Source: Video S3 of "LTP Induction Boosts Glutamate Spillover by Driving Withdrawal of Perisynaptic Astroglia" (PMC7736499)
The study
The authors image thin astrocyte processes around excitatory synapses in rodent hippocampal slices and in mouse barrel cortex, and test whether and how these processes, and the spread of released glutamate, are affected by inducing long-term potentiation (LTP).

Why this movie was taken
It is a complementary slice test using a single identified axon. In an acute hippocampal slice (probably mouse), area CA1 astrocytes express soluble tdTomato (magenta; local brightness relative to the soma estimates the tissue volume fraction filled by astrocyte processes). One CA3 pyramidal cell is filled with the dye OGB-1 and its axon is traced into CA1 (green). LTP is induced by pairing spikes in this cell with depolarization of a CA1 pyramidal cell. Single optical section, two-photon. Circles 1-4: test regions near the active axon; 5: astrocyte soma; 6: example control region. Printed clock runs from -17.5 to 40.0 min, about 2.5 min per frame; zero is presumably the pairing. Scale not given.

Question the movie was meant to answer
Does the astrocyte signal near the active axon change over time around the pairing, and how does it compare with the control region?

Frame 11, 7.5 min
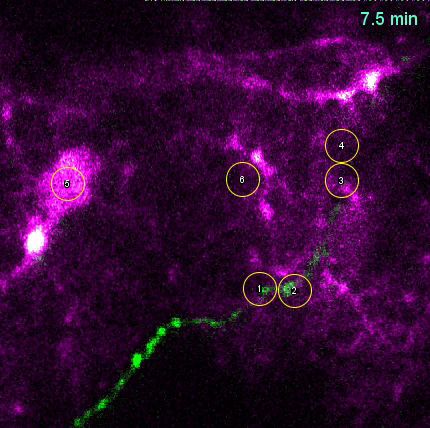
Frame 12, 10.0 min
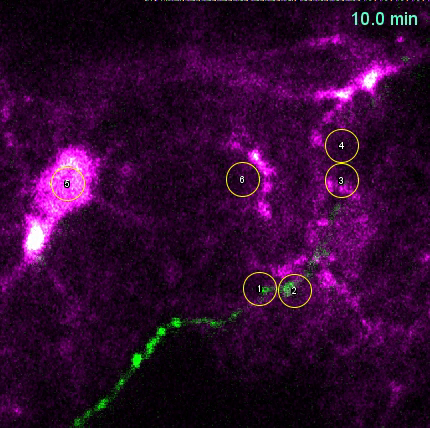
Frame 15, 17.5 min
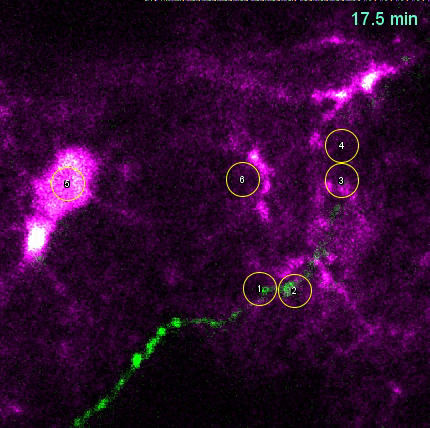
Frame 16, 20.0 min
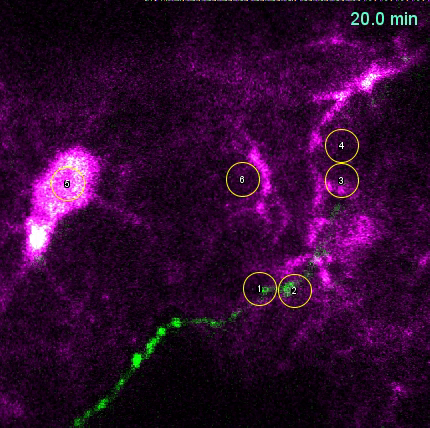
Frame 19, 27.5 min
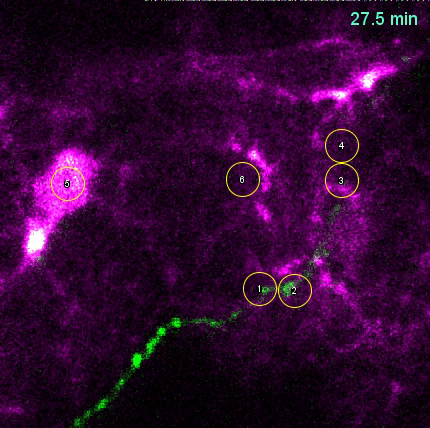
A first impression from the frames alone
A lasting tdTomato loss in region 1 does not follow the depth swings. Frames and earlier measurements: region 1 falls mostly between 5 and 15 min after pairing. Over 12.5-40.0 min it averages about 21% below baseline in the fixed circle, or about 28% when sideways drift is followed; control region 6 is 11-13% down. Region 1 does not rise when the nearby strand returns, and it rises slightly at about 25-27.5 min as the strand fades. Knowledge: soluble tdTomato tracks the volume of unresolved leaflets, and leaflet retraction would let glutamate spread further. Inference: this is the best candidate for local leaflet withdrawal with an onset of several minutes. It is one patch, and the excess over the control shrinks around 35 min.

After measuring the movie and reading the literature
Astrocyte dimming at one bouton is unexceptional
A small patch of astrocyte beside the active axon does dim by about a fifth after the pairing, but the whole field dims and shifts at the same time, and 8 of 68 separate patches elsewhere in this one movie dim as much, so the movie cannot show that the astrocyte withdrew there.

The movie asks whether astrocyte processes beside one fired CA3 axon thin after pairing. The first reader chose circle 1 as the best local candidate. What would decide it (depth planes, an unsaturated soma, unpaired axons) is not in the movie, so withdrawal itself stays untested.

The drop is real in the pixels. Circle 1 holds to 2.5 min, falls over 5-15 min, and averages 19% below baseline late on, 24% after background subtraction, against 3% baseline scatter.

It is not clearly local. The median random circle is about 15% down, and 8 of 68 non-overlapping circles lose as much as circle 1. With matched masks it ranks at 11-13% overall, 7-8% over frames 13-21, and 30-38% by 35-40 min. Without matched masks it ranks at 4-5%; on 82 pixels never under a drawn mark, at 50%. The answer depends on how drawn marks and drift are handled. Circle 2, on the next bouton, loses no more than the field.

Nor is the loss even. The upper half is unchanged and the lower half loses about 30%; the lower half holds a thin strand beside the ring. Tissue there slides about 4 px down and 4 px left, mostly during the dimming, while circles and axon image stay fixed. The axon looks like a still, so it cannot certify where the bouton is.

I then tested drift directly. Sliding the baseline image predicts an 11% loss where 27.5% is seen; lateral drift alone fails. Combined with the 15% field decline it gives about 24%, close to the observed value, though these factors may overlap. Against me, tracking leaves a 26% drop, the strand does not follow brief focus swings, and its peak fades more than all 22 nearby peaks, though not unusually in the field (12 of 98). That peak drifts onto the ring, which weakens the reading.

I put 60% on drift, field decline and chance sufficing, and 30% on some true withdrawal. Both causes are inferred.

The source paper already reports the biology: -12% near five firing boutons, against 3.4% in controls, plotted in Fig. S7G for what appears to be this axon. Circle 1 appears to be its bouton b1. An opened review warns that small focal-plane changes can imitate structural change in such thin processes. Two other movies were opened; neither is a suitable control. This is one noisy instance of a published average, not a new finding.

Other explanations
1. Leaflet withdrawal near the bouton contributes measurably (about 30%). FOR: circles 1 and 2 match boutons b1 and b2 in Fig. S7D; the paper's firing-bouton mean is -12% +/- 2%; the 5-15 min onset suits its 14 min time constant in bulk LTP; lateral drift falls short and 0 of 22 nearby peaks fade as much; circles within 25 px of marked axon points lose more than those beyond 90 px (-20% vs -14% tracked; 33 vs 371 overlapping circles). AGAINST: circle 2, on the next bouton, loses 8-13%, no more than the median circle; the excess at circle 1 is gone by 35-40 min; clean-pixel rank is 50%. Cause not tested.
2. Bleaching or dye loss alone (about 5%). FOR: field decline. AGAINST: cannot spare one half of a circle; the authors' bleaching fit is about 3%.
3. Drawn overlay or codec effect as the main cause (about 5%). The ring alters nearby brightness, and excluding all pixels ever covered shrinks the effect, but a static mark cannot make a time course without motion.

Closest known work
PMC7736499 (opened, source): nearest. Same axon, astrocyte and boutons, reported as a five-bouton mean. Left over here: the single-patch time course, its fall back to field level by 35-40 min, and a within-movie chance level. These are checks on one movie, not new biology.
PMC4737250 (passages opened): review warning that small fluctuations in imaging conditions, dye or focal plane can be mistaken for structural change in ultrathin astroglia; also cites PAP displacement after LTP and increased glial coverage in organotypic slices. No such dataset.
PMC9908992 (passages opened): EM, PAP retraction after fear conditioning; fixed tissue, no time course.
PMC6108058, PMC9233050: search abstracts only.

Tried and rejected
Phase correlation failed for a library-version reason, replaced in a check. First random-circle run returned nothing, rerun in a check. Ranking on a shifted stack (-19.6%, rank 26%) was set aside because the shifted ring entered the circle; replaced by checks. Box and strand-peak readings may include ring pixels. My first idea that lateral drift alone explains the drop was tested and rejected. Soma normalisation rejected for saturation; the green-channel soma readout was noisy and nonlinear. mmc2 and mmc3 were unsuitable as controls.

